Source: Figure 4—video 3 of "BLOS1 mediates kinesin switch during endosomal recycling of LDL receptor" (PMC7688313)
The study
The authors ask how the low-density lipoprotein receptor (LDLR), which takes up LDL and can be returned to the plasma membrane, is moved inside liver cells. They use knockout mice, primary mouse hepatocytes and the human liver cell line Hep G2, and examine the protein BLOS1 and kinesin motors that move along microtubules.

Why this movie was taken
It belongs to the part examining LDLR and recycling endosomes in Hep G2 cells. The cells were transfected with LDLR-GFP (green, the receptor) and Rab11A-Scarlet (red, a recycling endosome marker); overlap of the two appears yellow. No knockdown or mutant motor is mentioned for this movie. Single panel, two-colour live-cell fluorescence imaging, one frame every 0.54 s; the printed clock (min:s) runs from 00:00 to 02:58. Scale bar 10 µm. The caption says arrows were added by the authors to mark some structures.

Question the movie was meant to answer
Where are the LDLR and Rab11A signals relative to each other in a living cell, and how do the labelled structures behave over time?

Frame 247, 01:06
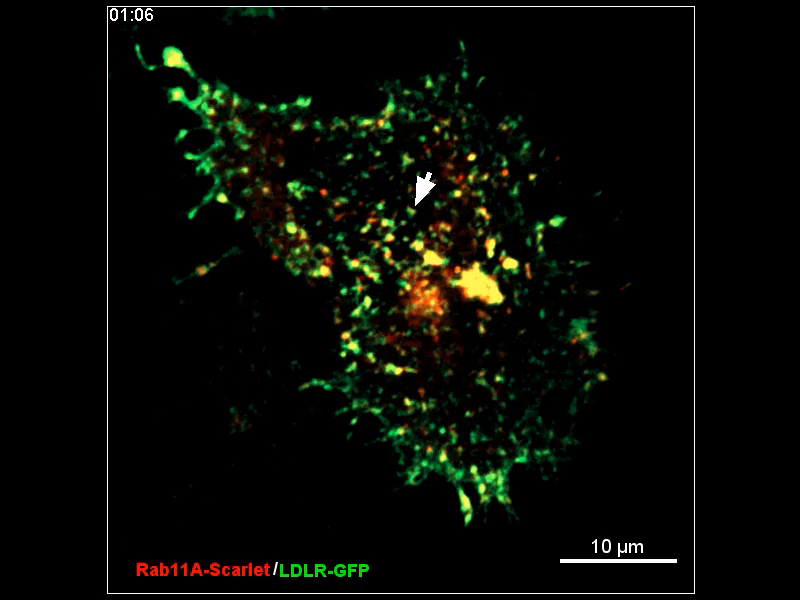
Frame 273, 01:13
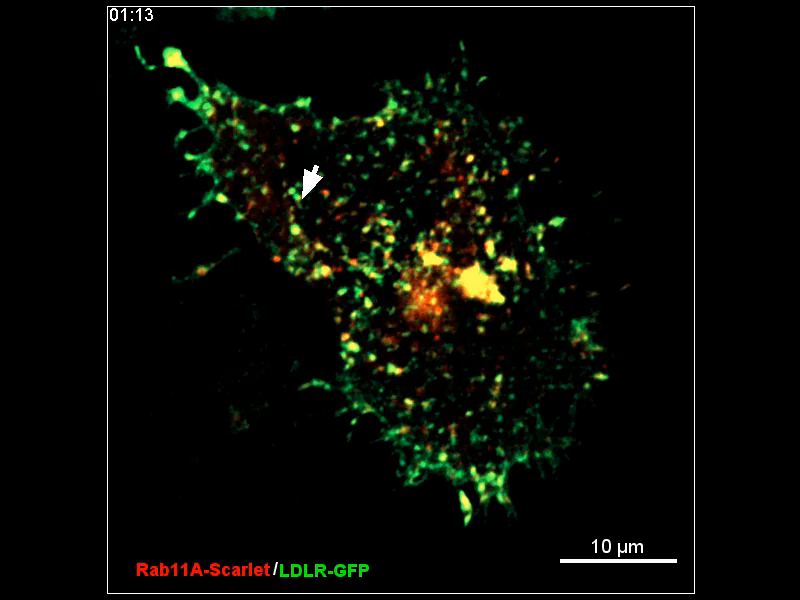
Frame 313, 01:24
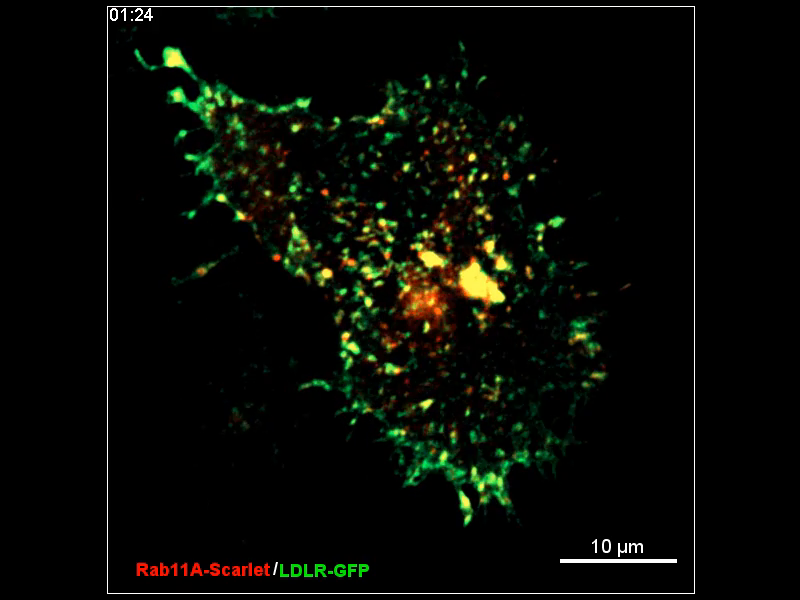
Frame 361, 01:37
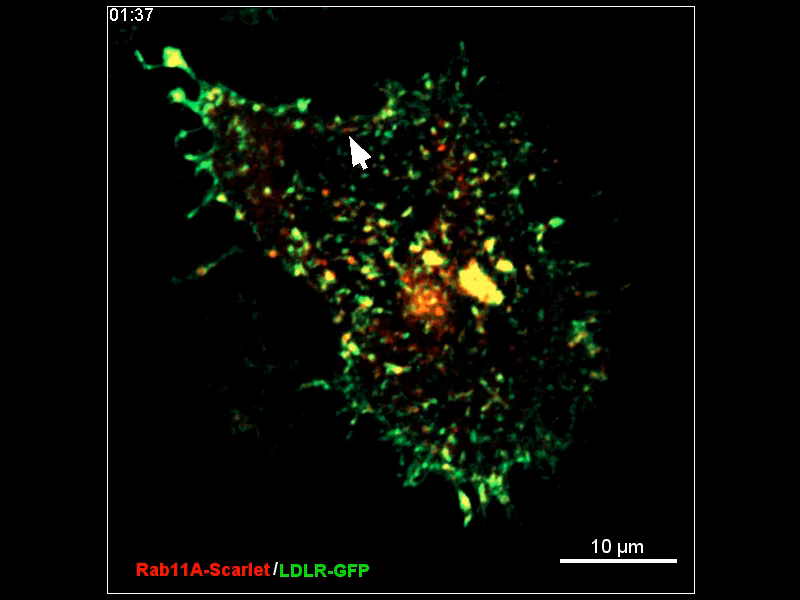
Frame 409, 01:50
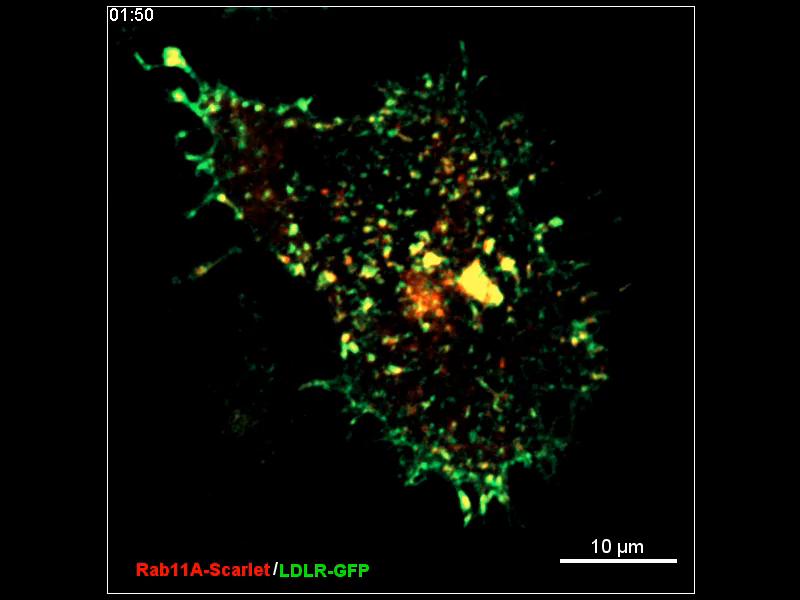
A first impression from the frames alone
An LDLR-rich swelling builds up at the concave margin before the candidate carrier arrival there. At 00:00 this stretch of margin carries only small LDLR beads. From roughly 01:10 a brighter, elongated LDLR structure is seen there, and it persists in later sheets, changing shape. The best candidate for outward arrival (02:45, note 18) reaches this same structure. Inference: it may be a local site where recycling receptor is inserted or gathers before insertion. A ruffle or fold bringing surface LDLR into focus would also brighten the edge, and no fusion event is resolved.

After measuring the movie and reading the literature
Receptor clumps gather at an inward-curving cell edge
In one cell (1 of 1 filmed with this receptor), a bright clump of LDL receptor and Rab11 forms at an inward-curving edge as spots already there move together and one incoming carrier may join early, but the film cannot show whether receptor is delivered into the outer membrane there.

Three things come first. The tests that would settle the cause could not be run: no membrane marker, no fusion readout, and carrier counting failed, the tracker doing no better than shuffled frames (7236 vs 7119 tracks). Everything rests on one site in one cell; no other movie shows LDLR. And one control came out against a simple redistribution account.

The swelling itself is seen. LDLR in its box is 1.47 times higher late than early, at the upper edge of what equal boxes in this cell do (97.6th percentile), without matching whole-cell drift, bleaching, refocus or saturation. It differs from the first description: it begins near 25 s, rises twice with a dip between, carries Rab11A as well as LDLR, and fades at the end.

What builds it? One bead already on the margin moves about 1.6 µm toward it in two steps, near 40 and 69 s. As it crosses the box edge the neighbouring strip falls from 29.8k to 11.4k. At 143-147 s close-by spots pack together: the central 0.7 µm gains 78% while a 2.6 µm radius gains 1.6%. These favour gathering. Against it, the neighbouring stretch's loss offsets 59% of the gain, but 42% of other gaining boxes have such a neighbour; step-by-step changes are only weakly opposed (r -0.36); and the widest box still gains about 15%.

Carriers are more interesting than my first report allowed. A Rab11A-rich spot heads toward the site at 20.5-22.1 s, and by 24.8-25.9 s a Rab11A-rich spot sits there, with a lasting local rise in both colours. The link between the two is unresolved. The carrier marked by the authors arrives at 165.2-165.8 s, after the last build-up, and decline follows. So 1 of 2 candidate arrivals precedes a rise. "Gathers" is therefore supported; "inserted" is untested. The final fall could be fusion, departure or local refocus. A small fold also remains possible: the apparent edge advances 0.24 µm.

The paper uses the movie only for co-movement of LDLR and Rab11A. Its Figure 4 and supplements show peripheral patches under KIF13A overexpression, as stills. Recycling vesicles gathering at cell tips when fusion machinery is depleted is known for transferrin receptor. What is left as new is the time course of one gathering without added KIF13A: a modest new case of a known kind.

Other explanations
1. Delivery or docking of carriers, with or without insertion. For: a Rab11A-rich spot moves toward the swelling, (452,112) at 20.5 s, (437,109), (426,109), (410,110) at 22.1 s; an orange spot is seen at about (385,117) by 24.8-25.9 s, and in a 24-px box LDLR rises from about 36 to 57 and Rab11A from about 27 to 43 and stays up to 32 s. I missed this in the first report. The link from 22.1 to 24.8 s is not resolved. A second carrier, marked by the authors, reaches the lower right edge at 165.2-165.8 s and is followed by decline, not growth. So 1 of 2 candidate arrivals precedes a rise. Arrival rates against other margin could not be compared (7236 tracks, 7119 in shuffled frames). Delivery as main cause about 0.18; actual insertion here untested.
2. Ruffle, fold or small edge movement. For: a dim fan of LDLR just above; the apparent edge advances 0.24 µm, though a fixed threshold also moves with brightness. Against: Rab11A rises too and discrete beads are seen to move. No membrane marker. About 0.15.
3. Ordinary turnover picked out by eye: Rab11A change inside, LDLR at the upper edge of the null. About 0.07 alone.
4. Whole-field drift, bleaching, refocus or saturation: not the sole cause. Local refocus is not excluded.

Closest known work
Nearest: PMC7688313 (passages, Figure 4 and both its supplements opened): peripheral LDLR/recycling endosome patches under KIF13A overexpression. Left as new: only the time course of one such gathering without added KIF13A.
PMC4571095 (passages opened): TfnR recycling vesicles gather beneath the membrane at cell tips when SNAP23/25 or VAMP2 is depleted; about 15-16 exocytic events per cell per minute by TIRF in controls. Same pathway, different cargo, with a fusion readout that is absent here.
PMC4217495 (passages opened): in neurons, receptors can stay clustered at an insertion site after fusion; nearest form of the insertion reading, seen with pH-sensitive tags.
PMC9305350 (passages opened): RAB10 promotes LDLR recycling from RAB11 endosomes in HuH7; no local margin gathering in passages read.
PMC9081326 (passages opened): KIF13A review.
PMC12227070 (abstract only): Rab25 endosomes moved to the periphery drive actin protrusion.
Searches: checks.

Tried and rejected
Automated carrier counting did no better than shuffled frames; checks returned no output. A check intensity sums and box-null values used a mask that removed bright swelling pixels; replaced by a check (drift kept). Source-loss balance as specific evidence: rejected, 42% of gaining boxes show it. My first claim that no arrival preceded the build-up: withdrawn after a check. A fast margin carrier at 110-113 s passes beneath the swelling rather than visibly joining it.

